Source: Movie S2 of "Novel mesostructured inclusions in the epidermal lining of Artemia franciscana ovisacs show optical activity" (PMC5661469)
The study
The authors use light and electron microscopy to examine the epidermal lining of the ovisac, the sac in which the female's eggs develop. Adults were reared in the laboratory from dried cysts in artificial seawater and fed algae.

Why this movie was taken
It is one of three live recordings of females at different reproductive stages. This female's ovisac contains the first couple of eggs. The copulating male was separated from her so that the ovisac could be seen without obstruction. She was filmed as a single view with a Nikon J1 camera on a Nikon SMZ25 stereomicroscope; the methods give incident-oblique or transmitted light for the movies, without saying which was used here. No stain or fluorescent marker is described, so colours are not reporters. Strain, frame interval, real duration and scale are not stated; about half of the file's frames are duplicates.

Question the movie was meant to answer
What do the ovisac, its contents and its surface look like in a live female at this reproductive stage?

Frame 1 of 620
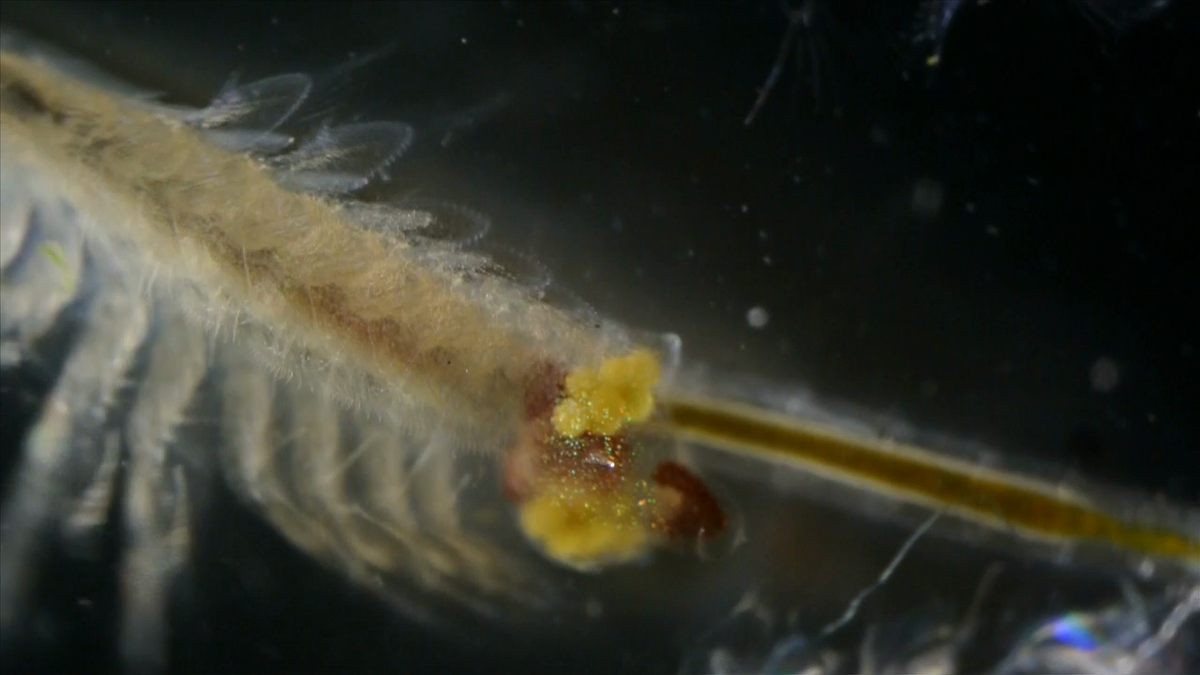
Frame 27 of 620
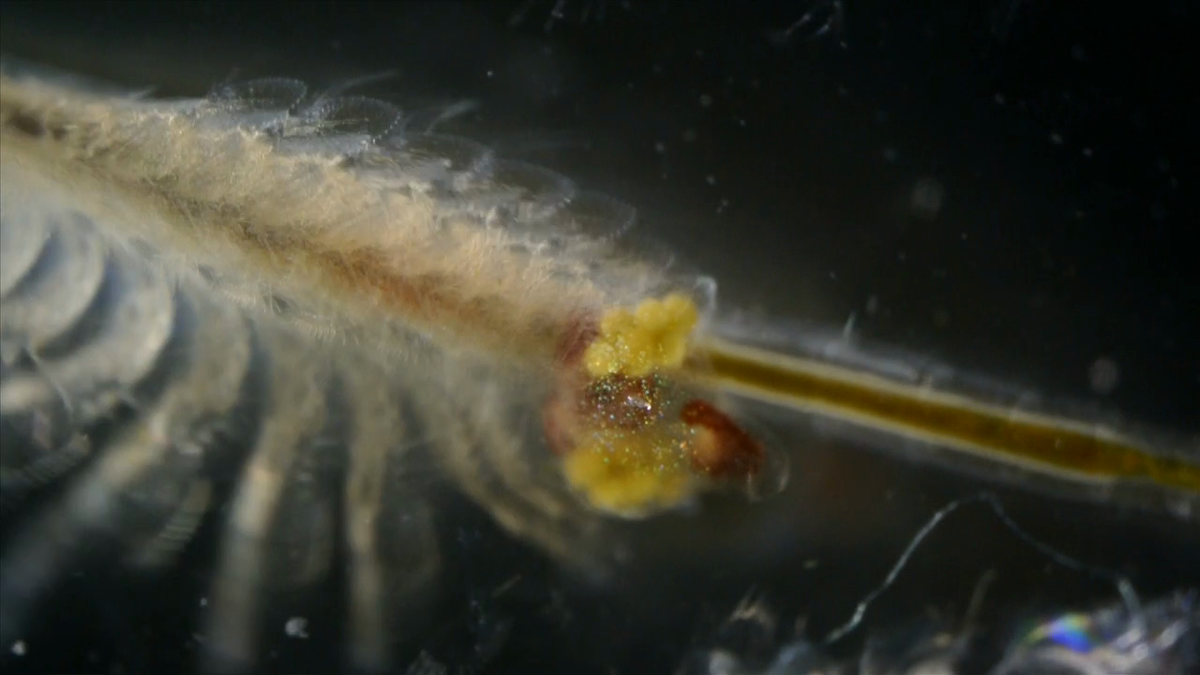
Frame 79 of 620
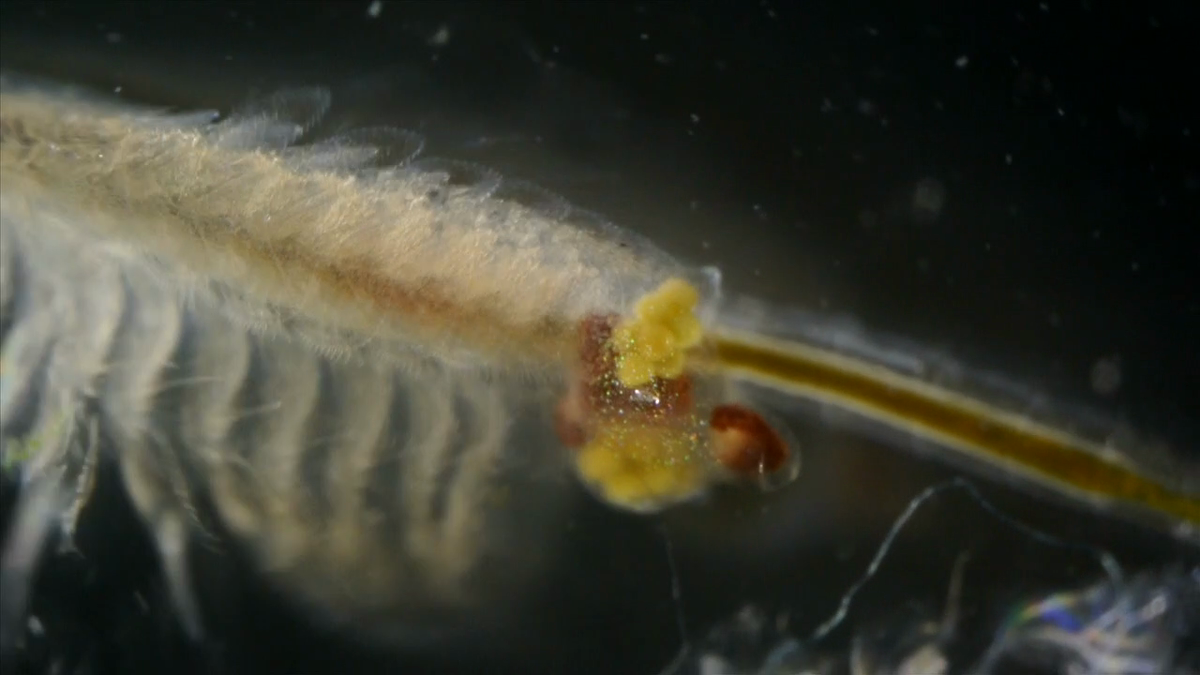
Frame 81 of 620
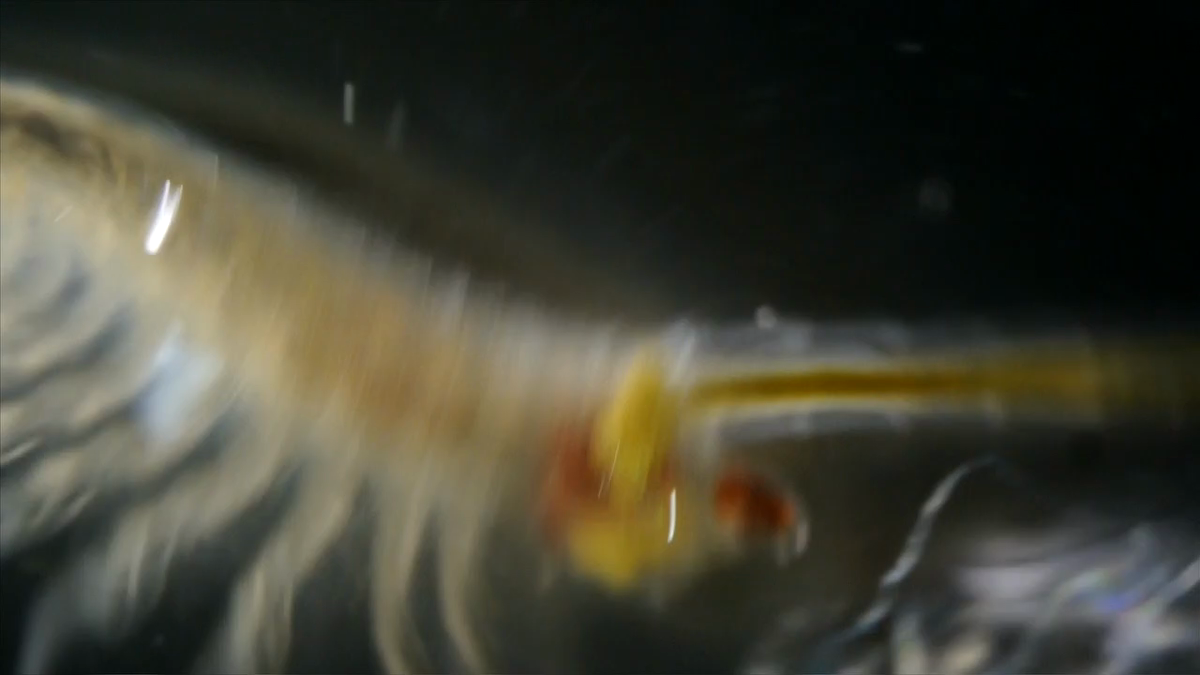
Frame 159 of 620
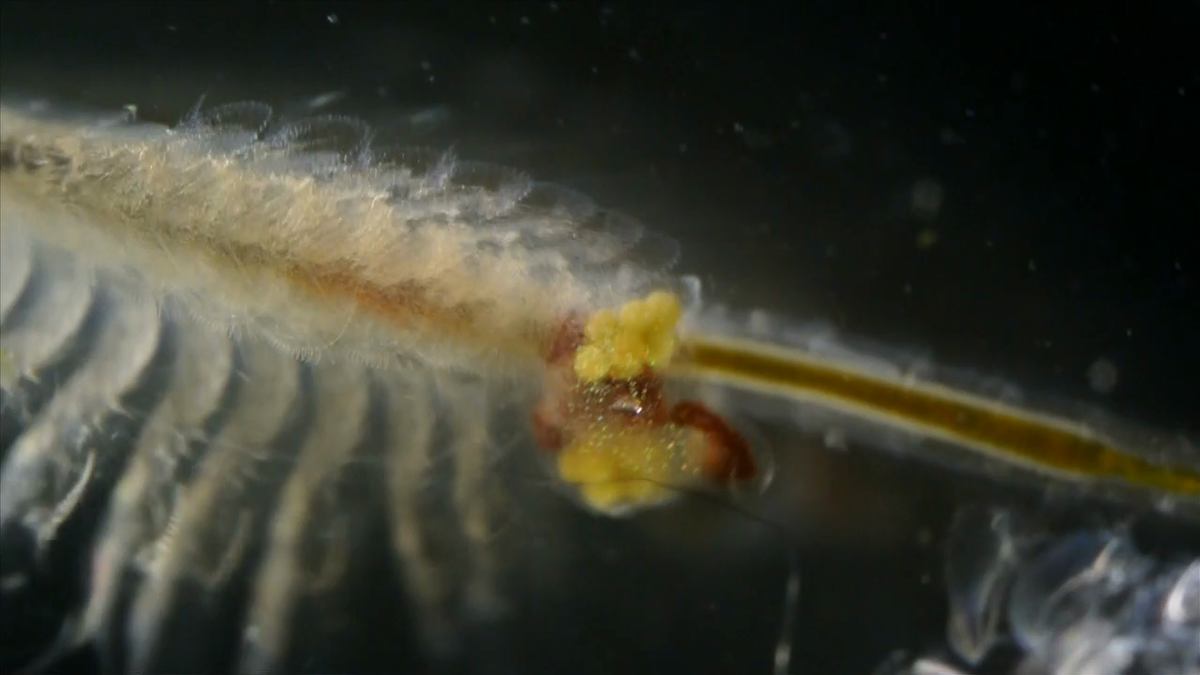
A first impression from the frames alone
Discrete multicoloured reflectors confined to one region of the pouch surface. Seen: separate point glints cross the boundary between dark gland and yellow oocytes. They stay over the same region through jerks, zoom and deformation of the tissues beneath, and are sparse on the tailward lobe even when it is sharp (379-619). Tissue that moves underneath while the glinting region stays put favours an overlying layer. Their separateness and roughly even spacing suggest one small reflecting body, or cluster of bodies, per unit of lining. Inference: the epidermis or cuticle here may hold ordered inclusions that reflect light. Neither their composition nor their function can be read from the movie.

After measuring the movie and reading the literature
Sparkling specks on a brine shrimp's egg sac
The coloured specks on this one live female's egg sac are real, and they match the light-reflecting flakes in the sac's skin cells that are the main result of the paper the movie comes from.

First, what cannot be tested or came out against the reader. The lamp was not varied, nothing was rinsed or polarised, and this animal was not sectioned, so the movie alone cannot say what the specks are. Their spacing is not even: random specks put through the same detector look the same or slightly more regular in 5 of 5 frames. 'One per unit of lining' has no support from the movie.

The egg sac of this one female does sparkle. Green, yellow, bluish and white specks lie over the dark gland and the near sides of both yellow egg masses. A peak counter finds more than ten in 263 of 310 decoded frames; the poorest frames cluster around jerks and defocus. The pattern is fixed to the animal: 57-81% of specks match between neighbouring frames in 7 of 8 pairs and 30% in the eighth, against 1-3% by chance.

Specks are denser over the gland than over the tailward lobe in 6 of 6 frames, 143 against 10 in total. The lobe is not empty. Specks cross the border between gland and eggs and stay sharp where the lower yellow mass is blurred. The gland region and the specks move differently by 5-14 pixels in 8 of 14 frame pairs, and together in 6 of 14. That favours an overlying layer, although flashes that change with tilt could add to the difference.

Neither of the two egg-free females glitters, while the counter recovers 92-100% of artificial spots added there. With one animal per stage and different lighting, this shows lack of glitter, not lack of reflectors.

The source paper answers the question. Its caption for this movie says that glittering flakes become apparent at the sac surface, and the text contrasts it with the other two movies. Dissected sacs glitter according to lamp position. Flakes reflect wavelengths unequally and are visible in polarised light. Electron microscopy places them inside the epidermal cells under the cuticle, and some in nuclei. They are striped and rich in nitrogen, but give no diffraction spots. The authors propose a light-reflecting umbrella over the eggs.

So the reader's inference of ordered inclusions in the epidermis is right and published. Only the uneven map is unreported, and lamp angle is its likelier cause. Moving the lamp around a live female would settle it.

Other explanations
Wet-surface highlights from the lamp, about 3%. For: two white patches in jerk frame 293 and a bright streak over the gland. Against: the specks are many, small, differently coloured and keep their arrangement in 8 of 8 pairs.
Granules in oocytes or gland, about 1%. For: in 6 of 14 pairs glints and the gland region move together. Against: specks cross the gland/oocyte border, are sharp over blurred yellow tissue, and differ from the gland region by 5-14 px in 8 of 14 pairs.
Debris or algae on the cuticle, about 1%. For: debris clings to the pouch tip. Against: none counted in the trunk box of frame 441; the paper's TEM finds inclusions only inside cells.
Camera noise or compression, negligible.
For the regional pattern only: lamp angle and curvature, about 75%, against a real difference in flake content, about 25%. The sparse lobe holds in 6 of 6 frames of one animal in nearly one pose, which does not separate the two; Fig. 2B shows glitter spread widely under tuned light.

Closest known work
Nearest: PMC5661469 (source paper, opened). Same movie, same glitter, same epidermal explanation, plus stage dependence and a proposed light-shielding role. Difference: it claims almost complete coverage, where the movie shows a bright band. Left as new: only my counts (sparse lobe in 6 of 6 frames; sliding in 8 of 14 pairs), which are descriptive. It cites Soniraj 2002 as showing similar glitter without comment (I did not open that source) and says guanine plates of fish and copepods differ.
PMC10241642 (opened at passages): shrimp white chromatophores with isoxanthopterin nanospheres. Same: light-scattering bodies inside crustacean cells. Different: spheres, white, other chemistry.
PMC4756290 (not opened, abstract): stomatopod vesicle reflector; different structure.
PMC11392275 (opened at passages): Artemia female reproductive atlas; the passages found do not mention these inclusions.

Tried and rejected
1) Even spacing: Clark-Evans suggested regularity; a detector-matched random null removed it in 5 of 5 frames. 2) One glint per cell: not testable; cells unresolved, and Fig. 2D shows many flakes per cluster. 3) Phase correlation for sliding tissue: rough, some failed local registrations; replaced by template matching with a forward/backward check, which gave 8 of 14 pairs for and 6 of 14 against. 4) Absolute glint hue: dominated by background yellow; replaced by local excess colour. 5) Trunk sharpness did not explain late glint counts, r = 0.04, but it measures the trunk, not the pouch.

